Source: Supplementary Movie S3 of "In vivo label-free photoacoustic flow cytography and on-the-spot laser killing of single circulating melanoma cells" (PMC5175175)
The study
The authors image melanoma cells in the blood of living mice without labels, using photoacoustic (PA) imaging (laser light is absorbed and gives off ultrasound). The system is coupled to a therapy laser that fires automatically when a PA signal at 1064 nm passes a set threshold.

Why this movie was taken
It tests detection and laser treatment of circulating tumour cells (CTCs) in the ear of an anaesthetised mouse. About 10^6 cultured B16F10 mouse melanoma cells were injected through a catheter. Upper left panel: control recording before injection. Lower left: after injection. Right column: snapshots copied from the recording. Images fuse PA signals from the imaging lasers (532 nm, mainly haemoglobin in vessels; 1064 nm, mainly melanin-containing cells) and the therapy laser. Colour runs black-red-white with normalised PA amplitude. A filled yellow circle is a drawn mark for a therapy-laser pulse (50 µm focus). Same content as Movie S2, with playback pauses added. The progress bar is labelled 7.1 s; frame interval not stated. Scale bar 100 µm.

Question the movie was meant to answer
Are there detection and therapy-laser events before or after cell injection, and if so where and when?

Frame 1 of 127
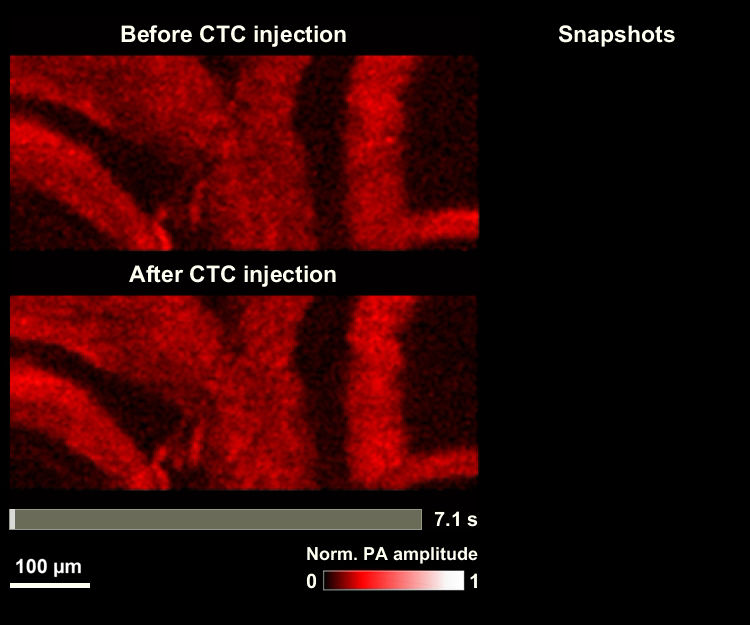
The blood vessels of the mouse ear are seen here by their own haemoglobin: red cells absorb the 532 nm pulses strongly and fill each vessel with signal, while the surrounding tissue stays nearly dark. A broad vessel with merging branches, a straight vessel about 70 µm wide with a side branch, and an oblique vessel make up this small network. Which are arteries or veins cannot be told from one frame. The slightly grainy signal within them probably combines detection noise with variation in red-cell packing.

The experiment adds B16F10 melanoma cells to this stream. Haemoglobin absorbs weakly at 1064 nm, whereas melanin still absorbs appreciably, so a pigmented cell should stand out as a compact, strong source even among millions of red cells. Crossing the threshold fires the therapy laser, whose energy the melanin would turn into heat and probably destructive vapour bubbles.

At this moment both recordings show ordinary perfused vessels with moderate amplitude, no near-maximal focal source and no therapy mark, and no snapshot has been captured. The vascular layout matches before and after injection, so the control samples the same vessels. Injected cells may already be circulating, but none is detected in this field yet.

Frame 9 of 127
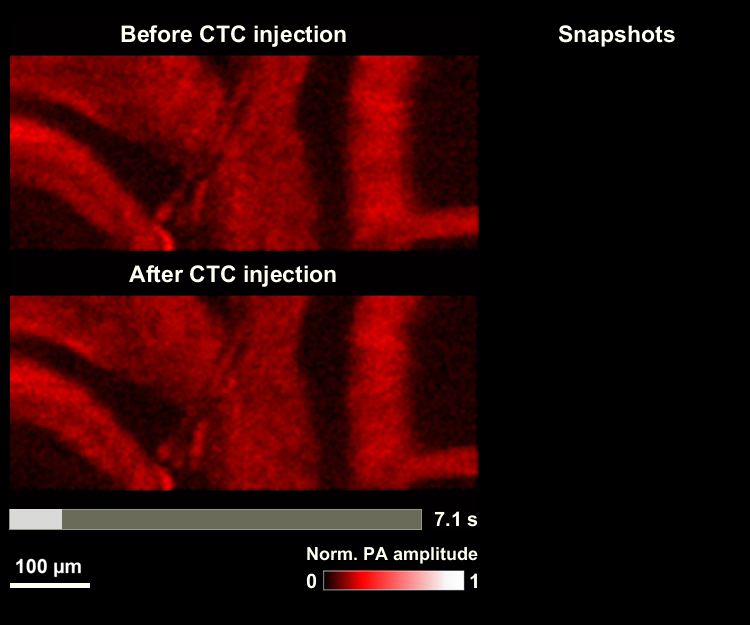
Blood keeps filling the same vessels over roughly the first 0.9 s on the progress bar, and no tumour cell is detected in either recording. No compact, near-maximal source appears, no therapy pulse is marked and no snapshot is added. In the control, this shows that red cells alone have not fired the laser so far. After injection, the same silence means only that no cell crossed the threshold here. Melanoma cells are far outnumbered by red cells, and in other work many injected melanoma cells lodge in the lung vessels soon after injection (PMC5333841).

Where branches join the broad vessel, thin oblique bands of weaker haemoglobin signal become clearer. They hold the same place throughout the interval and match between the two recordings, so they are probably fixed anatomy, such as gaps beside a narrow vessel that crosses or borders the junction, rather than shifting layers of red-cell-poor plasma. The vessel grain falls by about a third after the first frame, but the dark tissue's grain falls just as much, because later frames appear to average two successive scans. The smoothing therefore cannot separate detection noise from red-cell packing.

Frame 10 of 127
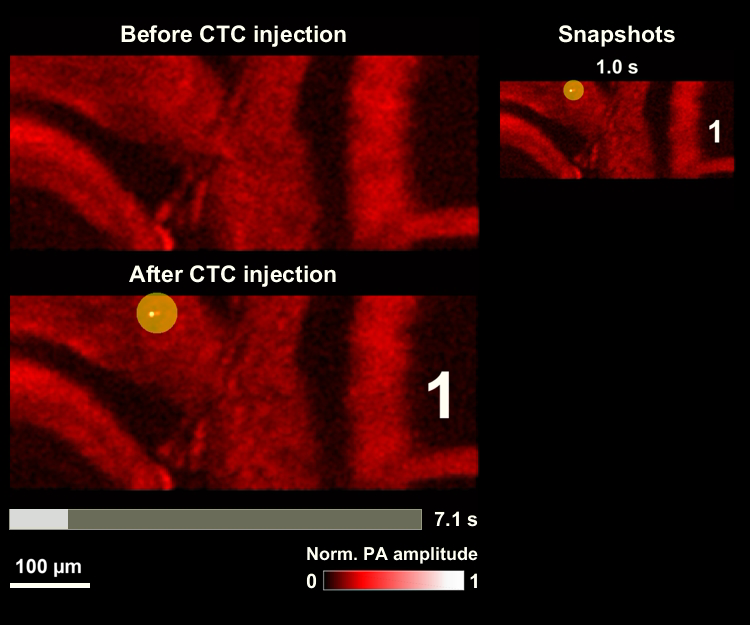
A pigmented melanoma cell has probably just entered the field in the bloodstream, giving the first detection. In the recording after injection, two compact spots, each about 6 µm across and roughly 8 µm apart, appear at 1.0 s inside the wide branch that joins the broad vessel's junction region. Neither was there about 0.1 s earlier, which fits a cell carried by flow better than fixed skin pigment. The therapy laser fired there, and the event was stored as snapshot 1.

The drawn 50 µm focus is centred on the weaker spot, so that one is probably the cell's own melanin signal, the trigger. The near-maximal spot to one side is probably the cell's response to the therapy pulse; the authors describe therapy shots as giving much higher signals than the imaging pulses. Both spots are smaller than a typical whole melanoma cell, so they may reflect a dense melanin cluster, or a moving cell sampled only briefly by the scan. A small cell cluster is also possible.

The control stays silent, and the surrounding vessels keep their haemoglobin signal. This frame shows targeting; whether the cell was destroyed is not yet visible.

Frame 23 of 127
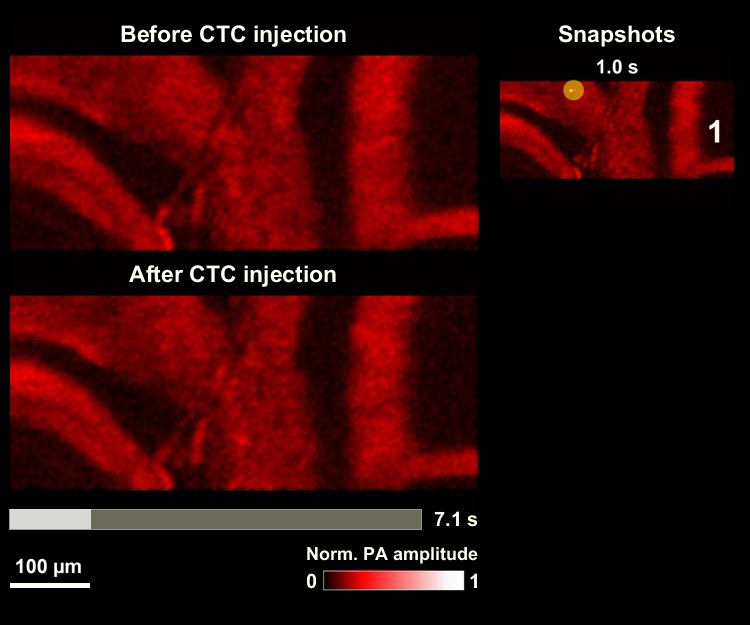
The melanin signal in the treated branch is gone by about 1.2 s on the progress bar and has not returned by 1.4 s. At 1.1 s the weaker spot still stands at the focus centre, unmoved, while the near-maximal one has already vanished. Because displayed frames appear to average two successive scans, a cell seen in a single scan would leave just such a one-frame echo, so pigment need not have lingered.

The loss does not show that the cell was killed. In the authors' companion recording, untreated melanoma cells drift through an ear artery and vein at roughly 0.2 to 0.3 mm/s and often drop out of detection for several scans before reappearing. At that speed an intact cell would probably still be in this field, and no displaced spot is seen, so destruction is plausible; a faster or undetected cell remains possible, and laser-made fragments would also wash away.

Red cells fill the treated branch with ordinary haemoglobin signal, with no lasting gap and no new signal spreading into the tissue. Flow has therefore probably continued without a clot or sizeable bleed, although finer wall or red-cell damage would not show here. Neither recording shows another therapy pulse.

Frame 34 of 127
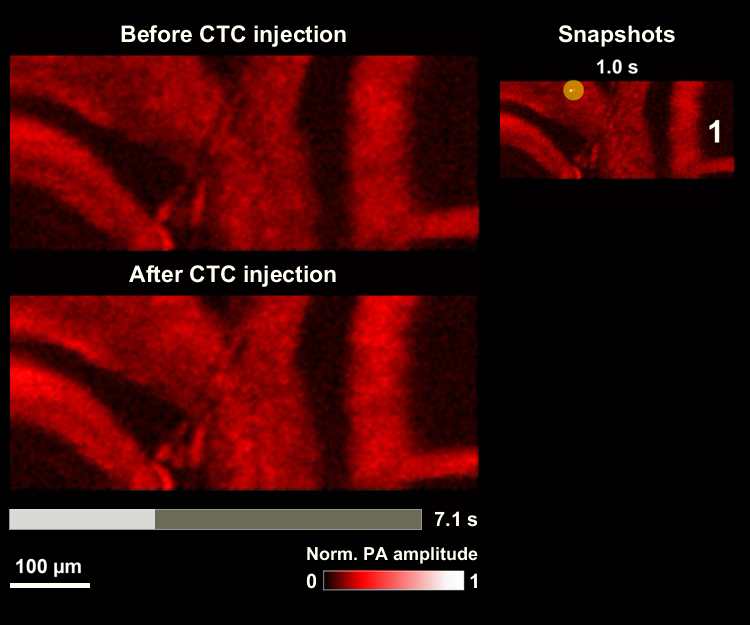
The blood carries no further detectable melanoma cell through this field from about 1.4 to 2.5 s on the progress bar. No near-maximal source, therapy pulse or second snapshot appears in either recording. Detected passages are therefore sparse so far: one after injection, none in the control.

The treated branch stays filled with red cells more than a second after the pulse, which further weakens the case for an occluding clot or large bleed. Haemoglobin signal rises modestly in the recording after injection, by roughly 15 to 25%, but in all the vessels together, including those far from the laser focus. A shared change in laser output or focus explains that better than a local response to treatment.

Between the oblique and broad vessels, short, narrow haemoglobin-filled segments, probably small vessels, strengthen along with everything else after injection and stay nearly steady in the control. They give no separate sign of uneven red-cell passage. Moderate specks near the junction come and go without triggering the laser, so they probably reflect red-cell packing or noise rather than melanin.

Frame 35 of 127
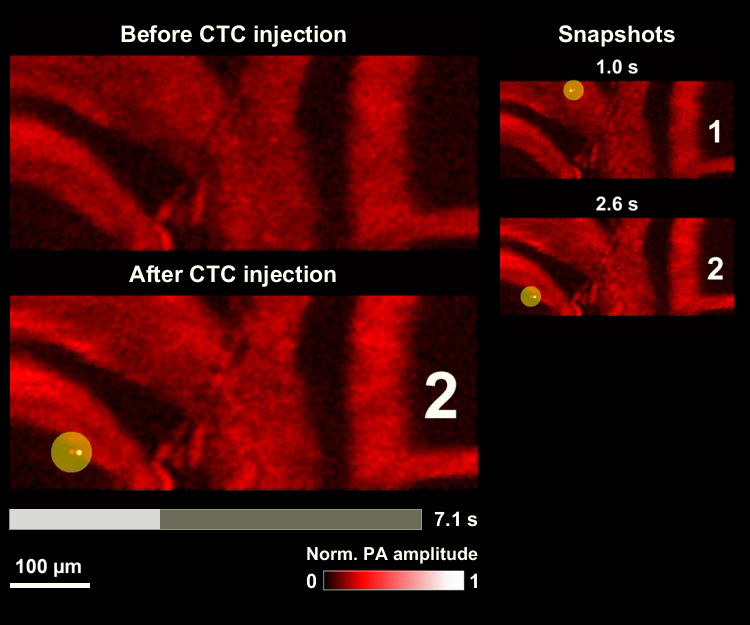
A second pigmented melanoma cell has probably been carried into the field, this time beside the oblique vessel. After injection, a paired spot appears at 2.6 s where none stood about 0.1 s before, and the therapy laser fires there, giving snapshot 2. It arises 1.6 s after the first detection and in a different place, so the same patch of fixed pigment cannot explain both. The control stays silent, which supports injected cells as the cause.

As in the first event, a weaker spot marks the focus centre and is probably the triggering melanin signal, with the near-maximal spot about 10 µm away generated by the therapy pulse. The weaker spot therefore gives the better estimate of the cell's position: roughly 10 µm outside the vessel's lower haemoglobin-filled margin, while the stronger one lies at that margin. The cell may be in a small neighbouring vessel too weak to see, or near the wall of an oblique vessel whose true edge is out of focus; slight tissue motion could also offset it. Ten micrometres seems a lot for the red-cell-poor layer alone. Destruction is not yet shown.

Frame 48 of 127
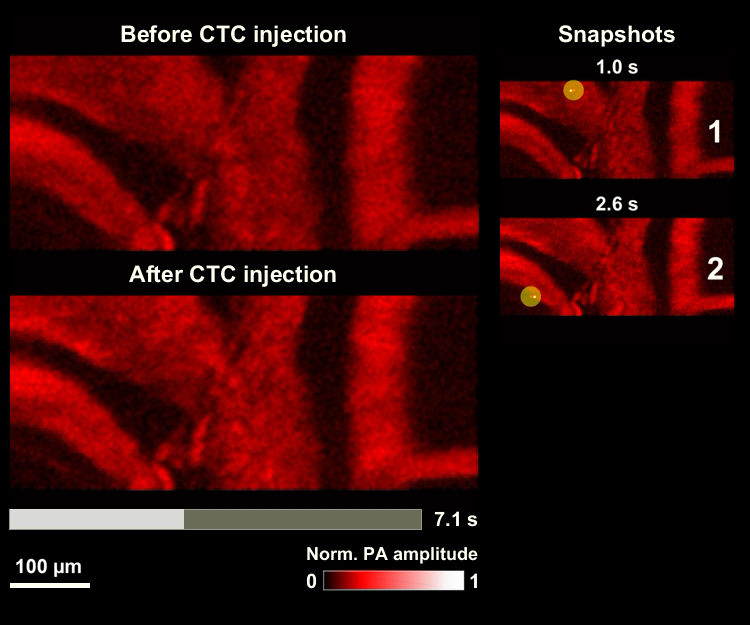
The second pigmented source has vanished from beside the oblique vessel by about 2.8 s on the progress bar and stays absent at 3.0 s, repeating the sequence at the first site. At 2.7 s the weaker spot at the focus centre remains in place for one frame, as averaging of two scans would leave, while the near-maximal spot is already gone, which fits a signal made only by the therapy pulse. No displaced spot turns up elsewhere in the field. A broken-up cell, or an intact one carried on without being detected, would both leave this result, so killing is still not shown.

This site is more informative about injury than the first, because the focus partly covered dark tissue outside the main haemoglobin-filled column. That tissue is dark again, with no pool of haemoglobin as an obvious bleed would leave, and no melanin-like source remains stuck at the wall. Red cells still fill the oblique vessel along its length, so an early blocking clot is unlikely, though subtle wall damage would be missed.

Neither recording shows a new therapy pulse. The junction's changing fine grain also occurs in the control and probably reflects red-cell packing and noise.

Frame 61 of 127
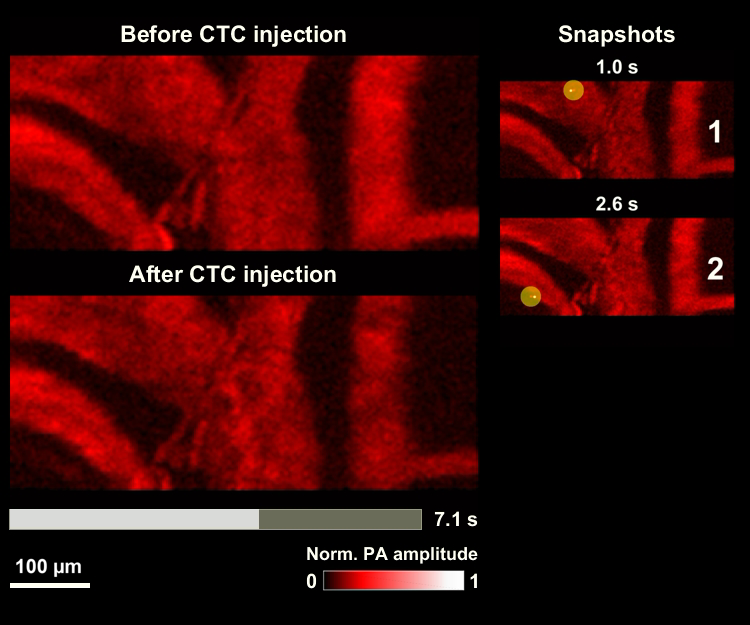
No further melanoma cell is detected between about 3.0 and 4.3 s on the progress bar: neither recording shows a near-maximal source, a therapy pulse or a third snapshot. The count stays at two detections after injection and none in the control. Since each point is probably scanned only once per 0.1 s, some cells could pass unseen, so this is a minimum rather than a count of every passage.

Red cells still fill both treated vessels, now about 3.3 s and 1.7 s after their pulses, so neither shows a forming blockage.

At about 4.1 to 4.2 s, after injection, haemoglobin signal drops abruptly by about a quarter in the straight vessel, its side branch and the short narrow segments, while the oblique vessel keeps its strength and the junction region turns mottled. The straight vessel was never targeted, and separate vessels change together within about 0.2 s while the tissue sits about 1 µm from its starting place. Slight tissue motion or a focus shift, perhaps from breathing, is therefore more likely than laser injury. A brief change in red-cell packing or flow is also possible.

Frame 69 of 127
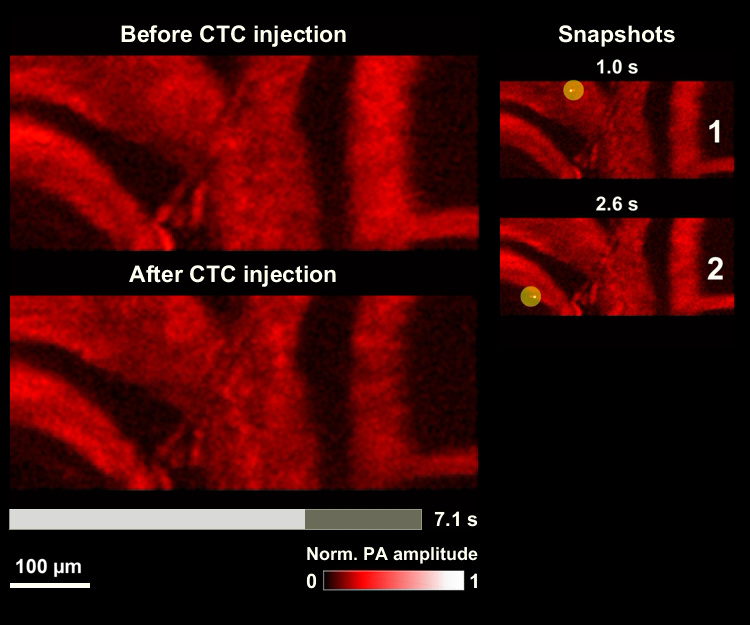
Blood flows on with no further melanoma cell detected from about 4.3 to 5.1 s on the progress bar. Neither recording gains a near-maximal source, a therapy pulse or a third snapshot, so the count stays at two after injection and none in the control. The gap since the second passage is now about 2.5 s, already longer than the 1.6 s between the first two, as irregular arrival of rare cells would allow.

After injection, the haemoglobin signal in the untreated straight vessel and its side branch has become more even but remains about a quarter below its earlier level. That persistence makes a single brief breathing movement less likely. The oblique vessel stays strong, which argues against a uniform drop in laser output; a lasting local focus change or lower red-cell content remains possible. The tissue now sits about 2 µm from its starting place, which favours the focus change.

The junction's mottling is coarser than in the control and began at the same step. Part of the pattern holds its place across several scans, so shifting red-cell packing and noise cannot explain all of it, and the same change in tissue position or focus may contribute. Both treated vessels remain filled.

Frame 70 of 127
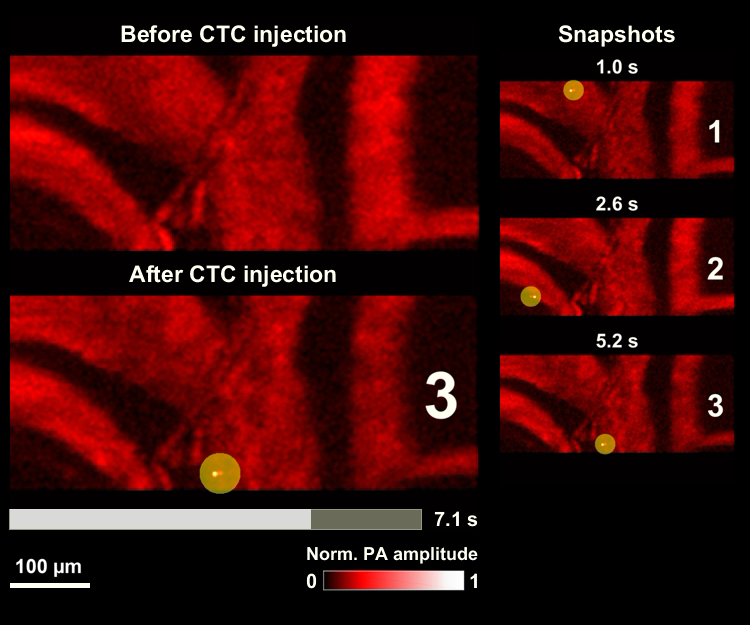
A third pigmented melanoma cell has probably been carried into the field, now near the side wall of the broad vessel, beside the short narrow segments. After injection, a paired spot appears at 5.2 s where none stood about 0.1 s earlier, and the therapy laser fires there, giving snapshot 3. It comes 2.6 s after the second event and at a third site, while the control stays silent. Brief signals at separate places fit rare cells in the stream better than fixed pigment.

The weaker spot again marks the focus centre and is probably the cell's triggering signal; the near-maximal one, 7 to 8 µm away, is probably its response to the therapy pulse. All three pairs lie along the same image axis, but the strong spot is on the opposite side in the second event. A short delay between trigger and pulse during a back-and-forth scan would produce that, and repeated cell clusters would not. Red cells still fill the surrounding vessel, but this frame cannot show whether the cell died.

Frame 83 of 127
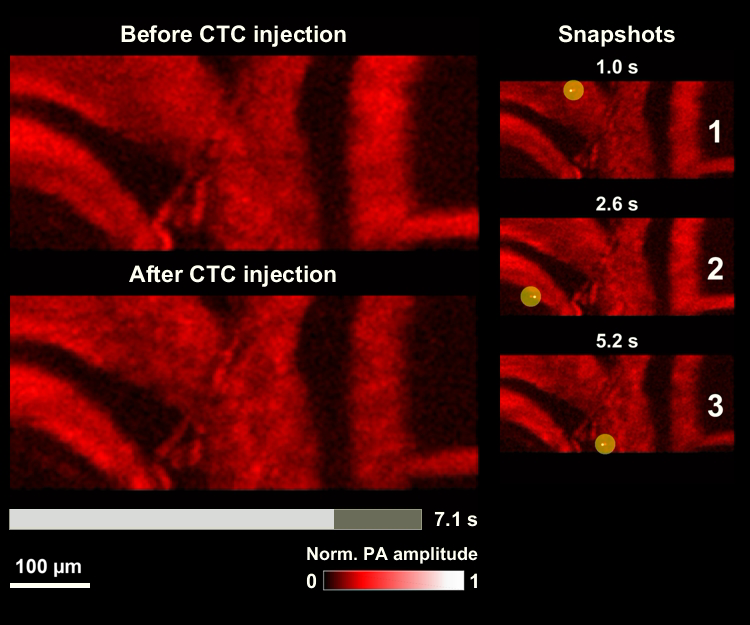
The third pigmented cell, or its melanin, is no longer visible at the margin of the broad vessel by about 5.4 s on the progress bar and is still absent at 5.6 s. As at the other two sites, the weaker spot at the focus centre persists unmoved for one frame, at 5.3 s, as averaging of two scans would leave. All three detections were therefore equally brief, probably one scan each, as expected for cells carried by blood. No displaced spot follows, but disappearance still cannot separate destruction from an intact cell that passes on undetected.

Red cells fill the targeted margin again, and the dark gap beside the short, narrow segments shows no spreading haemoglobin, so a sizeable bleed or a lodged pigmented cell is unlikely about 0.4 s after the pulse. A slower clot could still form.

After injection, haemoglobin signal in the untreated straight vessel and its side branch recovers only slightly, regaining about a quarter of the loss in the straight vessel. That small change is compatible with a shift in focus or in red-cell content and does not decide between them. Neither recording shows a new therapy pulse, leaving three detections after injection and none in the control.

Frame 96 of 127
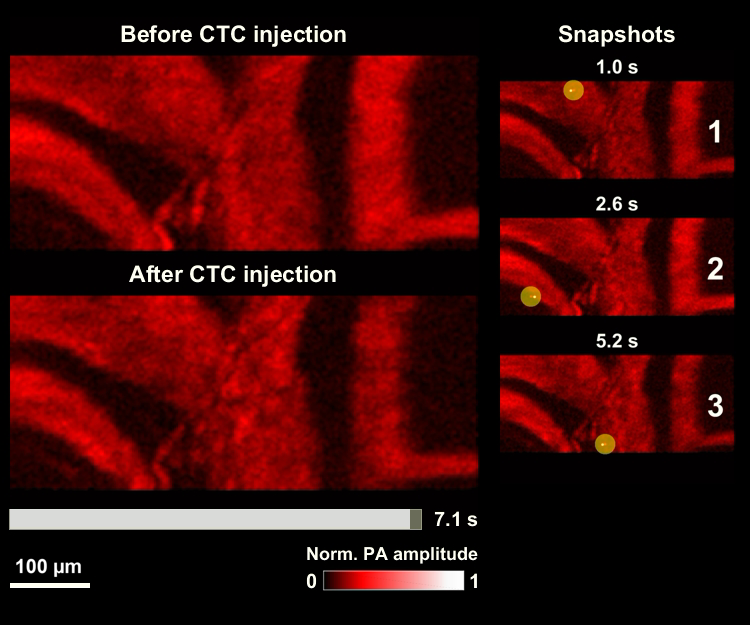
No further melanoma cell is detected from about 5.6 to 6.9 s on the progress bar, close to the end of the recording. Neither recording gains a near-maximal source, a therapy pulse or a fourth snapshot, so the count stays at three after injection and none in the control.

Red cells still fill the third target site about 1.7 s after its pulse, so no early occlusion is evident there. Close by, the narrow segment nearer the broad vessel loses about 15% of its signal at about 6.1 s, while the other does not fade overall. At about the same time the oblique vessel weakens by about a tenth, the side branch brightens by a similar amount and the tissue moves about 1 µm. Opposite changes in separate vessels point to tissue motion or focus more than to reduced red-cell passage, and vessel injury cannot be inferred.

The junction's mottling is stronger than in the control, and from about 6.2 s its coarse patches stay in nearly the same place. Red cells carried through the junction would rearrange them between scans, so a focus or position effect is likelier than uneven packing. The patches stay at moderate amplitude and do not fire the laser, giving no evidence of more pigmented cells.

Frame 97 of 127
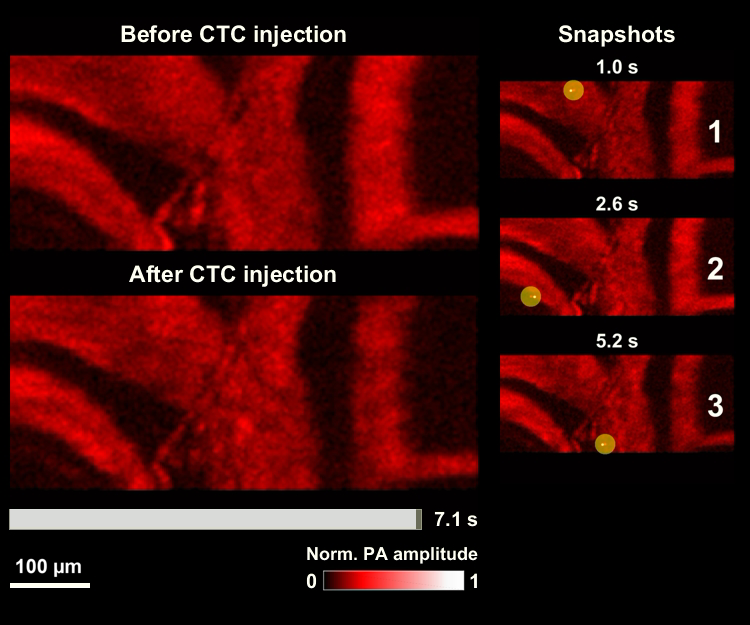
The blood vessels show no new event in the roughly 0.1 s to about 7.0 s on the progress bar. Neither recording gains a near-maximal source, a therapy pulse or a fourth snapshot, so with the recording almost over the count remains three detections after injection and none in the control. That difference supports the injected melanoma cells as the trigger. The control shown here is only a short excerpt, but the authors report that their full 20-minute control gave no 1064 nm signal as strong as a melanoma cell's.

Red cells still fill all three target sites, the third now about 1.8 s after its pulse, with no sign of a blockage or a pool of leaked haemoglobin. After injection, the junction's fine grain changes from one frame to the next, as noise or red-cell packing would, while its coarse patches keep their place at moderate amplitude and so are probably not flowing cells. The short narrow segments remain weak there but clear in the control, which still does not separate reduced red-cell passage from a focus change.

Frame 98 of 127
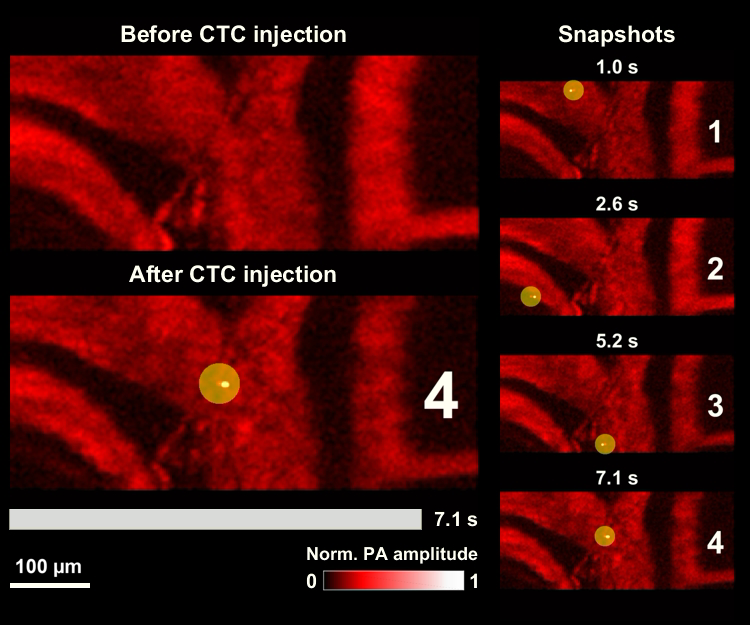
A fourth pigmented melanoma cell has probably been carried into the field, this time where the wide branch meets the broad vessel. After injection, a compact, near-maximal source appears at 7.1 s where only moderate, mottled haemoglobin signal stood about 0.1 s before. The therapy laser fires there, giving snapshot 4. The signal far exceeds the junction's mottling, so uneven red-cell packing is unlikely to explain it.

This arrival follows the third by 1.9 s, after gaps of 1.6 and 2.6 s, and all four sites differ, as expected for rare cells arriving irregularly in blood. The control ends with none. Four against none supports the injected cells as the trigger, and the authors' report of a silent 20-minute control makes chance firing less likely, though four events remain a small number.

A weaker signal at the focus centre again adjoins the strong one, which lies on the same side as in the second event and is the largest of the four. That fits a melanin trigger followed by the therapy-pulse response on a back-and-forth scan. With the recording at its end, this cell's fate is not shown.

